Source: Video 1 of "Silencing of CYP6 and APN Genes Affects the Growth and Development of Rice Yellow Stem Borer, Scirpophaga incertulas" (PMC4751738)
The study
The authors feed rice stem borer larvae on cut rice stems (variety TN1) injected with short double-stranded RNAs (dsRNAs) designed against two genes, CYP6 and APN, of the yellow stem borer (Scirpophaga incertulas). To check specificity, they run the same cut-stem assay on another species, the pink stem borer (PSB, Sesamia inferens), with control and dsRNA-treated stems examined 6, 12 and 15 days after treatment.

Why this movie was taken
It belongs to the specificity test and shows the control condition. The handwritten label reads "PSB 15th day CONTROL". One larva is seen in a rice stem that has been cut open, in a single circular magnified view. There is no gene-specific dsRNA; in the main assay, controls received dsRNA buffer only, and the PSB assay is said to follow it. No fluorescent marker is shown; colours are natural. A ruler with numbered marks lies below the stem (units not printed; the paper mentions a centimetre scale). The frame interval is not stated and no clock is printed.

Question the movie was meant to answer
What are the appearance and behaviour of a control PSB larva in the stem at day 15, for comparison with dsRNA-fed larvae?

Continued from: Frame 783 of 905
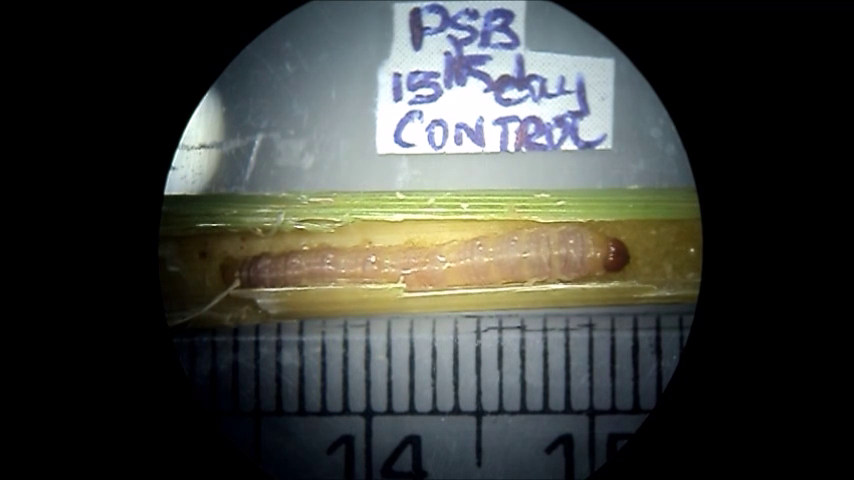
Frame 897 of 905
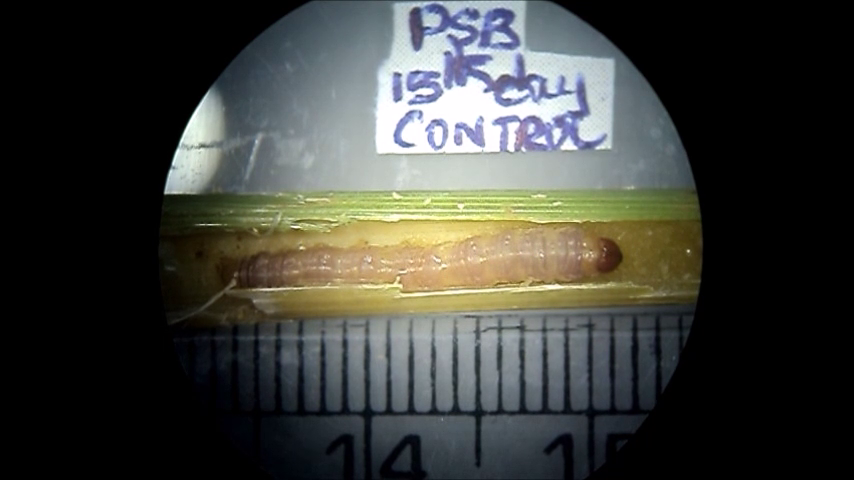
The larva stops crawling and rests. The stem slides back only about another seventh of a ruler division, stopping near frame 787, and tail and mid-body ride with it. At the earlier rhythm of about 72 frames, a fourth wave should have left the tail soon after frame 790; none does. Against the stem, the head draws back by about a fifth of a division, then stays put, and the deep crease across the front softens as its folds become more evenly spaced. The front segments are probably relaxing from the crowding left by the third step.

Body length settles near 18 divisions, and the front segments remain plump, probably held by steady muscle tone and haemolymph pressure. Because the larva completed three coordinated steps earlier, this quiet period reads as a pause rather than paralysis. The halt closely follows the pulling of the stem, so disturbance may have caused it, but a spontaneous stop or fatigue would look the same. This control animal is thus intact, well filled and mobile at day 15; feeding itself was never seen.

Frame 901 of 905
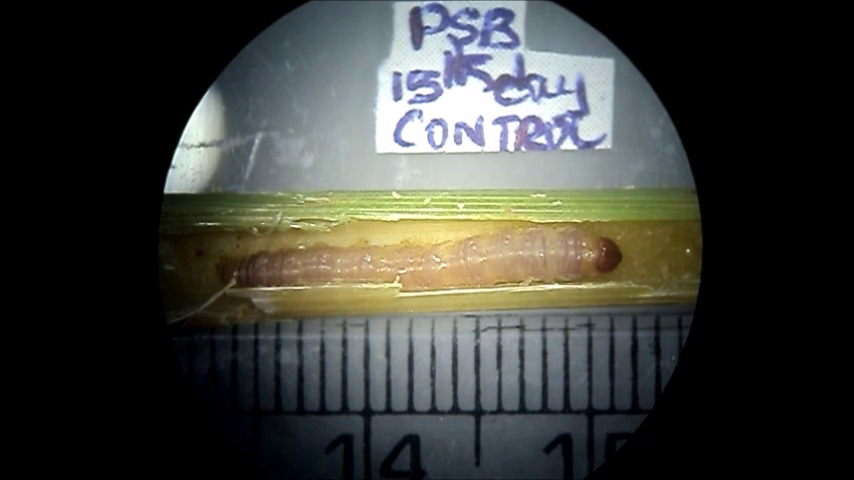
The larva stays in its resting pause and makes no visible movement of its own. Its head, front folds and tail keep their places against the stem, body length stays near 18 divisions, and neither a reach nor a wave of shortening from the rear begins. The barely detectable shift of the larva is shared by the stem and ruler, so it comes from the view or the mount rather than from muscle.

The body remains plump and its folds evenly spaced, as expected if haemolymph pressure and resting muscle tone are holding its shape. Only four frames have passed, so this stillness neither strengthens the reading of a pause nor points to fatigue. The evidence that this control can move at day 15 still rests on its earlier reaches and crawling steps.

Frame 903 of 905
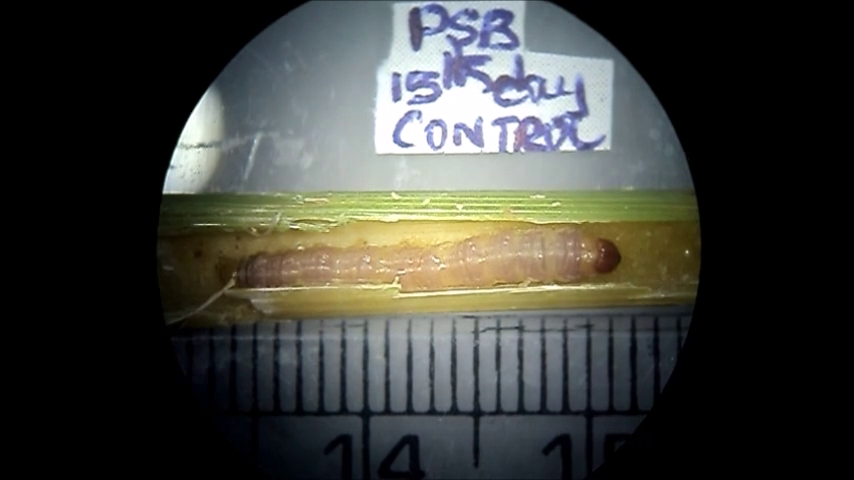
The larva stays at rest, with no visible muscle action of its own. Its head, front folds and tail keep their places against the torn fibre and the specks on the tunnel wall. The tiny shift is shared by stem, ruler and label, so it comes from the view or mount. No reach begins, and no wave of shortening leaves the tail. Resting muscle tone and haemolymph pressure probably still hold the plump shape, but two frames cannot distinguish a pause from fatigue.

The ruler has ten divisions between its numbered marks, which fits millimetres on a centimetre scale. The resting larva is therefore roughly 1.8 cm long.

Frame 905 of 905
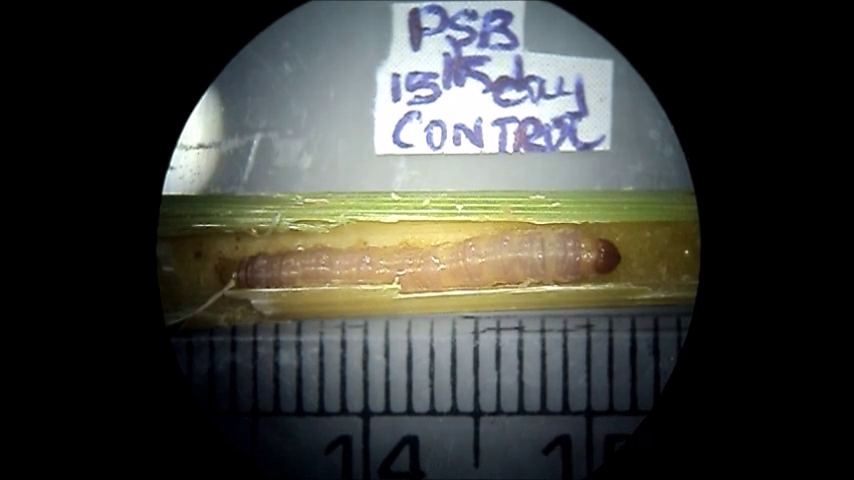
The larva ends the movie still at rest, with no visible muscle action of its own. Its head, front folds and tail keep their places against the torn fibre and the specks on the tunnel wall, and the front segments stay plump, probably through resting muscle tone and haemolymph pressure. Two frames cannot separate a pause from fatigue.

The body still measures about 18 ruler divisions, roughly 1.8 cm. That includes the small brown, rounded end piece behind the last pale ring, which travelled forward with the tail in the crawling steps and is therefore probably the last segment with its hardened anal plate, not stained stem tissue.

Taken together, this control pink stem borer is intact at day 15 and can probe, retract and crawl in repeated tail-to-head waves, so its nerves, muscles and hydrostatic skeleton work. Feeding was never seen directly. One control animal gives a baseline; whether the dsRNAs spare this species depends on comparison with treated larvae.

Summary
The larva is a soft-bodied tunneller: body-wall muscles squeeze haemolymph inside a flexible cuticle, and alternating anchorage, probably by hidden prolegs, turns shape change into movement. The frame interval is unknown, so times are frame numbers. At frame 1 it lies plump and intact in the split stem. By frame 115 it is probing with its head while the hind body stays put. Through frames 115–435 it repeatedly bunches, curls and reaches, and the folds of its front segments pack and spread. From about 470 to 570 the front unbunches and reaches far along the tunnel. The larva then crawls in three waves that each start at the tail and run to the front: about 570–620, 645–700 and 719–781. The tail gains about 0.4, 1.3 and 1.5 ruler divisions. The stem slides backward, probably by hand, from about 749 to 787, while the third wave is still passing through the front half. The larva then rests, still plump, to frame 905, about 1.8 cm long if divisions are millimetres.

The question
The movie answers this clearly for one animal. At day 15, the control larva is plump, glossy, pinkish and segmented, with a dark head capsule and no obvious shrinkage or blackening (frames 1 and 905). It can probe, curl and uncurl (115–435), stretch (470–570) and crawl (570–781), then rest (after 787). Its neuromuscular control therefore works. Browned, ragged stem suggests feeding, but no biting is visible and cutting could have torn the tissue. The comparison is only partly served: this is one animal, without weight, earlier days or a time scale. The paper's companion movies show one larva labelled CYP-treated and one labelled APN-treated at day 15, and both also bend, reach and change place, but single animals filmed differently cannot show that the dsRNAs spare this species.

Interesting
1. The crawling waves are regular: the tail surges at about frames 578, 650 and 722, and each wave takes roughly 40–60 frames to reach the front. This tail-to-head order matches other caterpillars (PMC5210696, PMC12015574). A fourth wave, due near 794, never comes, just after the stem was pulled. I am confident of the rhythm, but not that handling stopped it. Film larvae from below in clear tubes, with and without a gentle pull, tracking prolegs and segments.

2. Body length varies from about 15 to 20 divisions, mostly through the front segments. This is clear, and means a single length could mislead when judging growth or dsRNA effects. The front may have more compliant cuticle or different muscle activation. Compare length with weight and head-capsule width, and measure segment stiffness.

3. The larva stays bunched and retreating early, then reaches far ahead before its first step and leaves its position. Other caterpillars probe with the front body before setting off (PMC12015574), so it may be testing the path; equally, it might be adapting to exposure, or fleeing light and dryness, or this may be spontaneous. Confidence is low with one animal. Vary light, humidity and time since opening, using several larvae.

